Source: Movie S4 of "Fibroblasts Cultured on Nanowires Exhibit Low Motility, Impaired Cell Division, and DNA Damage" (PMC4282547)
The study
The authors culture L929 mouse fibroblasts, an immortalized line, on vertical gallium phosphide nanowires of three lengths (1.5, 3.8 and 6.7 µm; about 1 nanowire per µm², randomly placed) and on flat polystyrene or flat gallium phosphide, and examine how the cells behave.

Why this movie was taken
It is one of a set of live recordings, one or more per substrate; this one is the medium nanowires (3.8 µm). Cells were left to adhere for 24 h before imaging. It is label-free phase holographic microscopy (633 nm laser), captured at 1 min intervals. Grey level shows cell thickness, with green at the top of the scale; green is not a fluorescent marker. The thickness scale in µm is at left and its limits change between frames. The clock, in minutes, runs from 0 to 1254. A ruler in µm is printed above the single image.

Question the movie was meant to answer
How do fibroblasts move and divide on medium-length nanowires over about 21 h?

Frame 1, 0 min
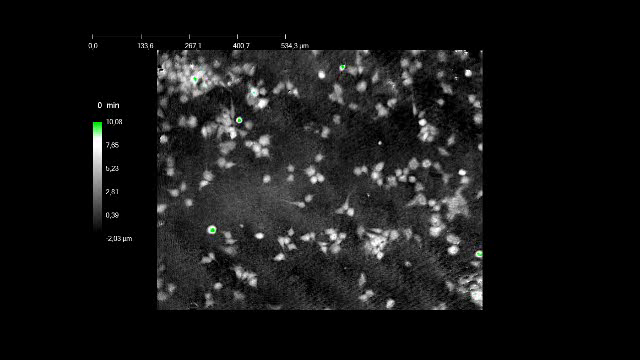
L929 fibroblasts normally crawl by polymerising actin at a leading edge, gripping the substrate through integrin adhesions and pulling the rear forward with myosin. To divide, they loosen those adhesions, round up, segregate their chromosomes, pinch in two and respread. Here each cell meets a bed of 3.8 µm nanowires, several hundred beneath a cell 20 µm across, so adhesions may be confined to wire tips and sidewalls, and the membrane may drape over the wires or sink between them. The recording tests whether cells so held can still travel and complete division.

After 24 h of adhesion, most cells remain compact, roughly 15–25 µm across, with few broad lamellae, suggesting limited spreading, though thin edges could be lost in the noisy background. A minority are polarised, drawing out one tapered process that could be a leading protrusion or a tail still anchored to wires; only movement will tell. Many cells sit in pairs and clumps, which could reflect seeding, cell–cell adhesion or daughters that failed to disperse. A few isolated, round cells reach the top of the thickness scale, near 10 µm. They are candidates for mitosis, but poorly attached or dying cells would look the same until they divide, respread or stay round.

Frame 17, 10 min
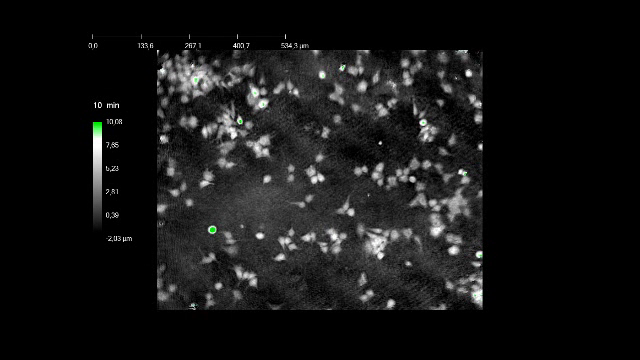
At least one fibroblast appears to complete cytokinesis on the wires. Near the right edge, a compact, bright oval cell becomes two-lobed by 4 min and is two adjoining bodies by 7 min, still paired at 10 min. That speed fits an actomyosin ring pinching a cell already in anaphase, although respreading daughters would be firmer proof. This cell was not among those at the top of the thickness scale, so peak height alone does not identify mitosis.

Other cells thicken: the isolated round cell at lower left becomes tall across most of its width, and the one beside the small cluster at upper right passes about 10 µm. Both may be rounding for mitosis, but detachment remains possible.

A tall round cell beside the second upper-left group turns from a sphere at 2 min into a teardrop by 6 to 9 min by putting out a thinner lobe. Actin-driven respreading onto the wires probably explains this, so a tall sphere need not be about to divide. The polarised central cells keep their thin processes and their bodies barely move. Most cells stay in place, which is too little time to judge migration.

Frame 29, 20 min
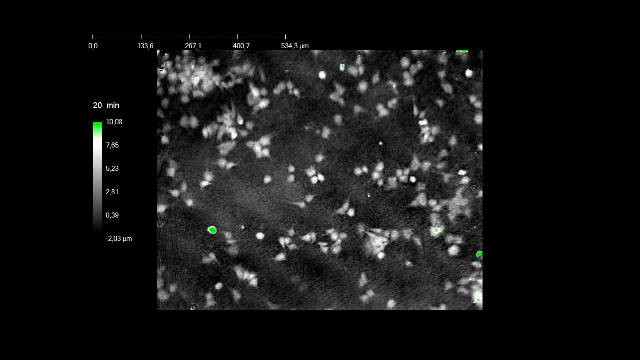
A second fibroblast is probably dividing on the wires. The tall cell beside the small upper-right cluster stays round to 13 min, then by 17 min has lengthened and become two-lobed, and it keeps that shape at 20 min. This fits a mitotic cell elongating in anaphase as its actomyosin ring furrows, and makes detachment less likely for this cell, though overlap with a neighbour is not excluded. The earlier pair near the right edge remains side by side without obvious respreading, so its daughters have not yet moved apart.

The isolated lower-left cell remains very tall and is slightly less circular at 20 min, but shows no furrow. Beside the second upper-left group, the teardrop cell keeps its thin lobe while its rounded end stays tall, so it respreads on one side only. Many upper-left cells appear about 1 µm thinner together from 17 min, including flat ones that do not change shape; this is a shift in the phase baseline, not flattening.

Most cells keep their positions and neighbours, so any migration remains slow over these 20 min.

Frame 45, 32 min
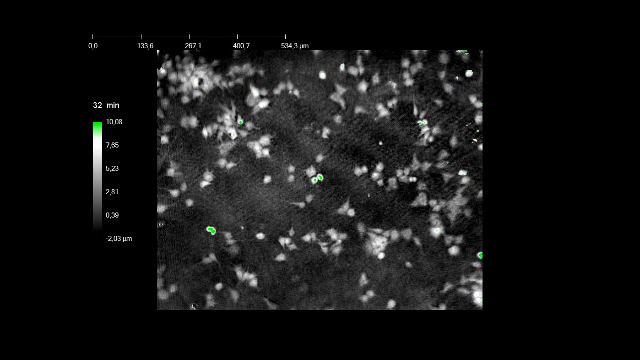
Division is continuing on the wires. The upper-right dividing cell has resolved into two rounded bodies side by side, each with its own thickness peak at 32 min. This strengthens the case for completed furrowing, although the daughters have not respread.

A third fibroblast probably divides in the chain of cells right of centre: a compact round cell persists to 29 min, then appears as two small, equal lobes at 32 min. An actomyosin ring can furrow a cell within minutes, but this rests on one time point.

The isolated lower-left cell changes from nearly round at 23 min to two-lobed by 26 min and stays so. It may be cleaving, but the unequal lobes and lack of separation leave a large bleb possible.

Two touching central cells jump in height between 29 and 32 min, probably by rounding up, though a phase error could contribute. Most cells hold position, and the right-edge daughters remain together, so dispersal lags well behind cleavage.

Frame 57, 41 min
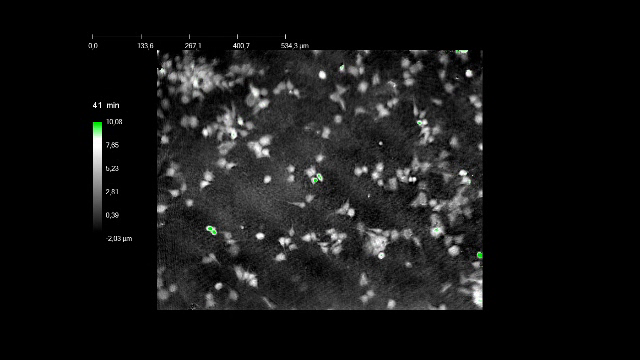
The isolated lower-left fibroblast is now most likely in cytokinesis. Its unequal lobes even out and their far ends draw apart, leaving a narrow waist between two tall, similar bodies by 41 min. A symmetric furrow fits actomyosin ring constriction better than the large bleb I left open earlier, although the halves still touch. It stayed two-lobed from about 26 min, so this cleavage looks slower than the others; wire anchorage might slow separation, but one cell cannot show that.

The small pair in the chain right of centre persists, strengthening that division. In the upper-right pair, one daughter falls below the top of the height scale from 38 min while its sister stays tall, perhaps beginning to respread, though no lamella is visible.

The two central cells remain tall, and the right-hand one lengthens without a clear furrow: early anaphase or a shape change are both possible. Most other cells keep their places and neighbours, so net migration remains small.

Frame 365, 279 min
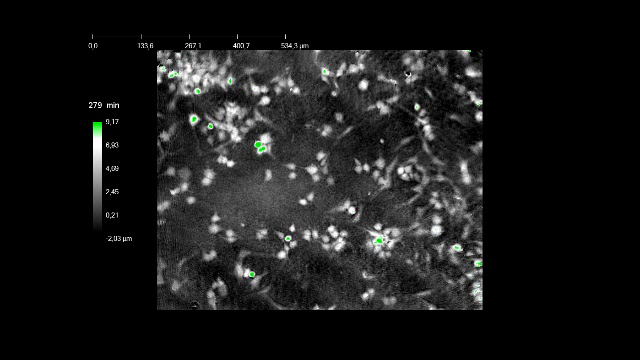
L929 fibroblasts keep starting divisions on the wires, but not every furrow holds. The right-hand central cell, merely lengthened at 41 min, splits at about 45 min, and a round cell at the edge of the clearing splits at 157–163 min. By contrast, a cell below the central groups rounds up from about 205 min and furrows between 245 and 259 min, then closes into a single round body by about 270 min and is still one at 279. Cytokinesis probably failed, which would leave one binucleate cell, although overlapping daughters could look the same.

Many fibroblasts, mostly in the right half, are now elongated and thinly spread, with long, sometimes branched processes that bridge neighbouring groups, so the compact starting shape was not a fixed limit. Actin protrusion anchored on successive wires would do this. In related work, L929 cells pinned by nanowires still actively extend such processes (PMC4686997).

The bodies travel little: the lower-left daughters sit only 20–30 µm apart. Several upper-left cells stay tall from about 200 to 279 min. Prolonged mitosis, poor attachment and piling-up remain possible, and a lower scale top since about 203 min makes more cells qualify.

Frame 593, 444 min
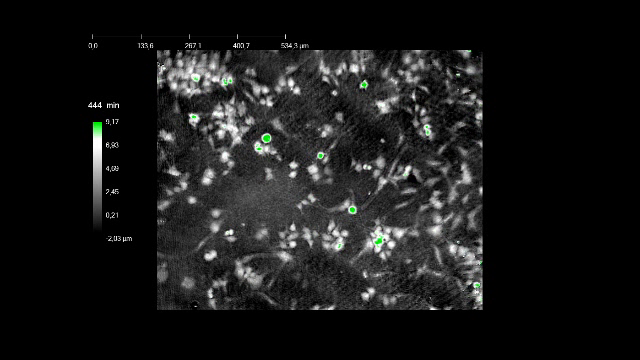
Fibroblasts are still rounding up and cleaving on the wires more than seven hours into the recording. In the short row right of centre, one compact cell grows taller until about 430 min, then is two small, equal bodies by 435 min; a cell at lower left makes the same change. Both fit an actomyosin ring closing within minutes. In the upper-right column, one tall peak becomes two between about 414 and 429 min, but a neighbour rounding up could look the same.

Two touching cells near the centre enter and leave division almost together, as sisters often do. Both round up from about 370 min, lose their round outline between 395 and 403 min, and flatten between 423 and 444 min into roughly four low bodies that regain processes, so respreading works here.

Other cells are slow. A round cell right of centre stays tall from about 340 to 444 min without furrowing. Left of centre, one tall since about 180 min becomes lobed only at 415–425 min. Mitotic delay or weak adhesion could explain both. An unusually large neighbour is at full height by 444 min.

On the right, the compact ring of cells has opened up among separate spindle-shaped cells, probably through crawling. Several left-hand pairs barely move.

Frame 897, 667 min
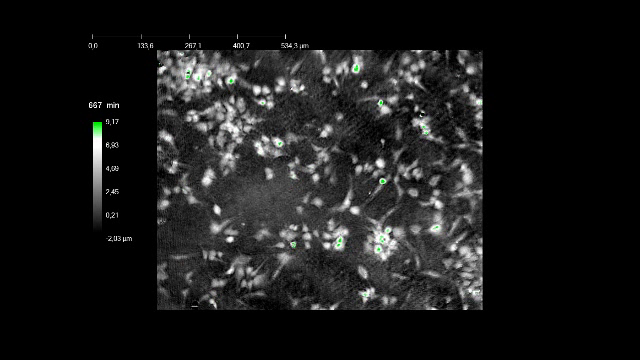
Some fibroblasts on the wires now divide abnormally. The very large round cell left of centre, about 23 µm across, breaks into three arms at about 469 min, and these respread by about 580 min into a tight cluster of about seven cells. Near the centre, another large cell rounds up from about 530 min, breaks into several lobes between 580 and 600 min, and flattens by 645 min. A multipolar spindle in a cell with extra centrosomes, perhaps after an earlier failed division, would explain lobes and size together, but nuclei are invisible and blebbing is possible.

Two neighbours beside the clearing show both outcomes. The upper one rounds up from about 460 min and splits into two equal bodies at 500 min. The lower one rounds up soon after but stays tall until about 612 min, more than two hours, turns irregularly two-lobed from 620 to 650 min, and is one low body at 667. Delayed mitosis with failed cytokinesis is likely.

The round cell right of centre loses its extra height by about 540 min without ever furrowing, so tall does not always mean dividing. Another there rounds up between 639 and 660 min. Dark gaps inside the tallest upper-left peaks suggest phase errors, so heights there are unreliable.

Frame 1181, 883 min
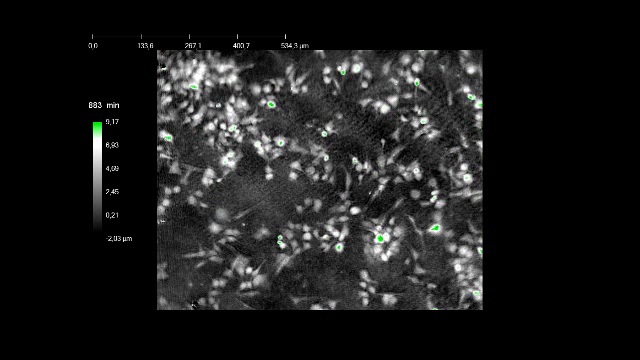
Another large fibroblast divides into too many parts. Beside the clearing, a round cell about 21 µm across is at full height by 735 min and between 758 and 767 min breaks into about four lobes, which respread on the spot. A multipolar division fits best, though blebbing cannot be excluded. An ordinary-sized cell at the left end of the lower central row stays round to 874 min and is two small, touching bodies by 883, as a single actomyosin ring would produce.

Elsewhere rounding ends without two lasting daughters. The round cell right of centre notches into two lobes at about 680–688 min, but is one tapered body by 713. A compact cell beside the clearing stays tall from about 685 to 833 min, then within about ten minutes becomes a broad, low disc with no furrow seen. Exit from mitosis without division would look like this; a dying or detached cell is the alternative.

Near the lower right, a tall body with a long process persists throughout, which argues against simple mitosis. The two upper-left groups now nearly merge, yet the clearing stays mostly empty: divisions add cells locally and few crawl into free wire area.

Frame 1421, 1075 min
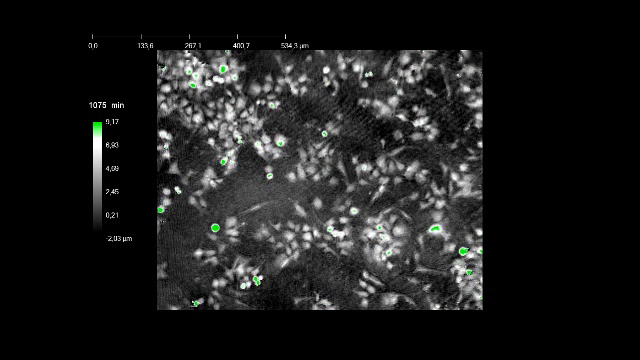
Fibroblasts are still dividing on the wires nearly 18 hours in, some into three. Beside the lower-left cluster, a large cell about 21 µm across stays round and very tall from about 1020 to 1053 min, becomes a triangle at 1056–1059 min and is three touching bodies from about 1064 to 1075, two still tall and one lower. Furrows forming between three spindle poles would give a triangle first, so a tripolar division is the best explanation, although chromosomes are not visible. Cells made tetraploid by blocking cytokinesis often divide this way: about 15–18% of mitoses in tetraploid mouse 3T3 fibroblasts were multipolar (PMC3208627).

Smaller cells divide in two. In the upper right, a single tall cell at 1059 min is two small, equal bodies by 1066, and near the left edge another becomes two-lobed by about 1074.

Others may be entering mitosis. The cell below the clearing gains height from about 1042 min and is a smooth, tall disc by 1061, while one at lower right rounds up between about 1062 and 1075; both are large and neither has furrowed.

The upper-left groups now form a nearly continuous, packed patch, yet the clearing remains largely empty. Between 1025 and 1075 min most cells keep their neighbours, so division outpaces dispersal.

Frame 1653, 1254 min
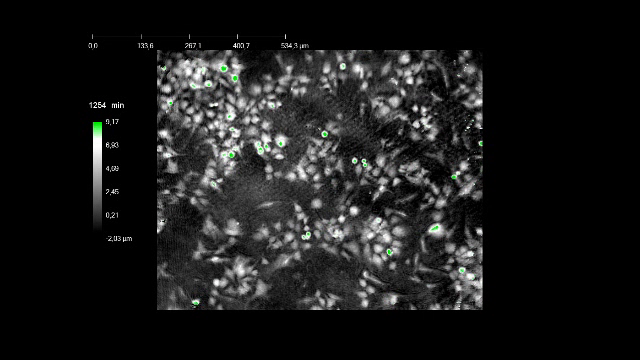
Normal and faulty divisions continue to the end of the recording. Near the right edge, one cell becomes tall and round between about 1218 and 1227 min, elongates by 1245 and forms two bodies by 1254, roughly 30 min from rounding to cleavage. A round cell right of centre splits between 1239 and 1245 min, and another in the lower central row becomes two-lobed between 1248 and 1254. So wire contact does not block adhesion release or furrowing.

The larger cells did worse. The tall disc below the clearing breaks into irregular lobes at about 1105 min and flattens by 1150, and the rounded lower-right cell splits into three or more lobes between 1100 and 1143 min. The three bodies beside the lower-left cluster merge from about 1082 min into one broad, tapered cell that lasts for over an hour, probably multinucleate. A round cell above centre remains tall without furrowing, perhaps arrested or weakly attached.

One of the cells that has sat at the clearing's edge divides at about 1100–1110 min, and its products stay beside it. Most cells keep their neighbours and the clearing stays largely empty, so progeny accumulate where they are born.

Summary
L929 fibroblasts crawl by coordinating actin protrusion, integrin adhesion and myosin contraction; they divide by loosening adhesions, rounding, furrowing and respreading. On these 3.8 µm wires they divide throughout but hardly travel. Ordinary cells, about 13–19 µm across when rounded, split into two equal bodies within minutes, as at 4–7, 45, 433–436, 500, 1059–1066 and 1239–1254 min. By 279 min many cells, mostly on the right, had extended long processes although their bodies moved little. Detected cells rose from about 210 to 345, probably an undercount in packed groups; the upper-left groups merged and the clearing stayed largely empty.

Other divisions went wrong. One furrow opened by 259 min and closed again by 270. One cell stayed round for over two hours before an irregular, apparently failed split at 620–650 min. Six large rounded cells, about 20–26 µm across, broke into several lobes, at about 469, 580, 760, 1061, 1105 and 1105 min. The three bodies from 1061 min later merged into one broad cell.

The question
Largely answered. Movement is strongly limited: the median net shift of tracked cells was about 3 µm per hour, near the resolution of the recording. Measured the same way in the companion movies, it was about 8 µm on polystyrene, 28 on flat gallium phosphide, 6 on short wires and 2 on long wires. These are single fields with different densities. Later work found L929 cells immobile at this wire density, clustered because daughters do not disperse, with reduced proliferation (PMC4686997).

Division continues but looks less productive: detected cells rose about 1.7-fold in 21 h, against 2.8-fold on polystyrene and 2.3-fold on flat gallium phosphide. Nuclei are invisible, so chromosome errors and binucleation are inferred from shape.

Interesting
1. Every multi-lobed division followed here came from an unusually large cell. A failed division could make a large cell with extra centrosomes, which then divides multipolarly. More multinuclear cells were reported on wires of this density (PMC4686997). The lobes and sizes are clear, the nuclear cause is not, and multi-lobed divisions were not systematically scored in the controls. Test with histone and centrosome reporters and lineage tracking.

2. Some tall bodies persist far longer than a mitosis: one left of centre from about 11 h, one above centre from about 750 min and one at lower right from about 600 min, all to the end. Arrest, poor adhesion or piling-up could explain them. Persistence is certain, identity is not. Add a viability dye and a mitotic marker.

3. The clearing remains sparse while adjacent groups pack. Immobility alone predicts this, because few cells started there, but altered wires or coating remain possible. Image that patch by electron microscopy, and seed cells onto it again.

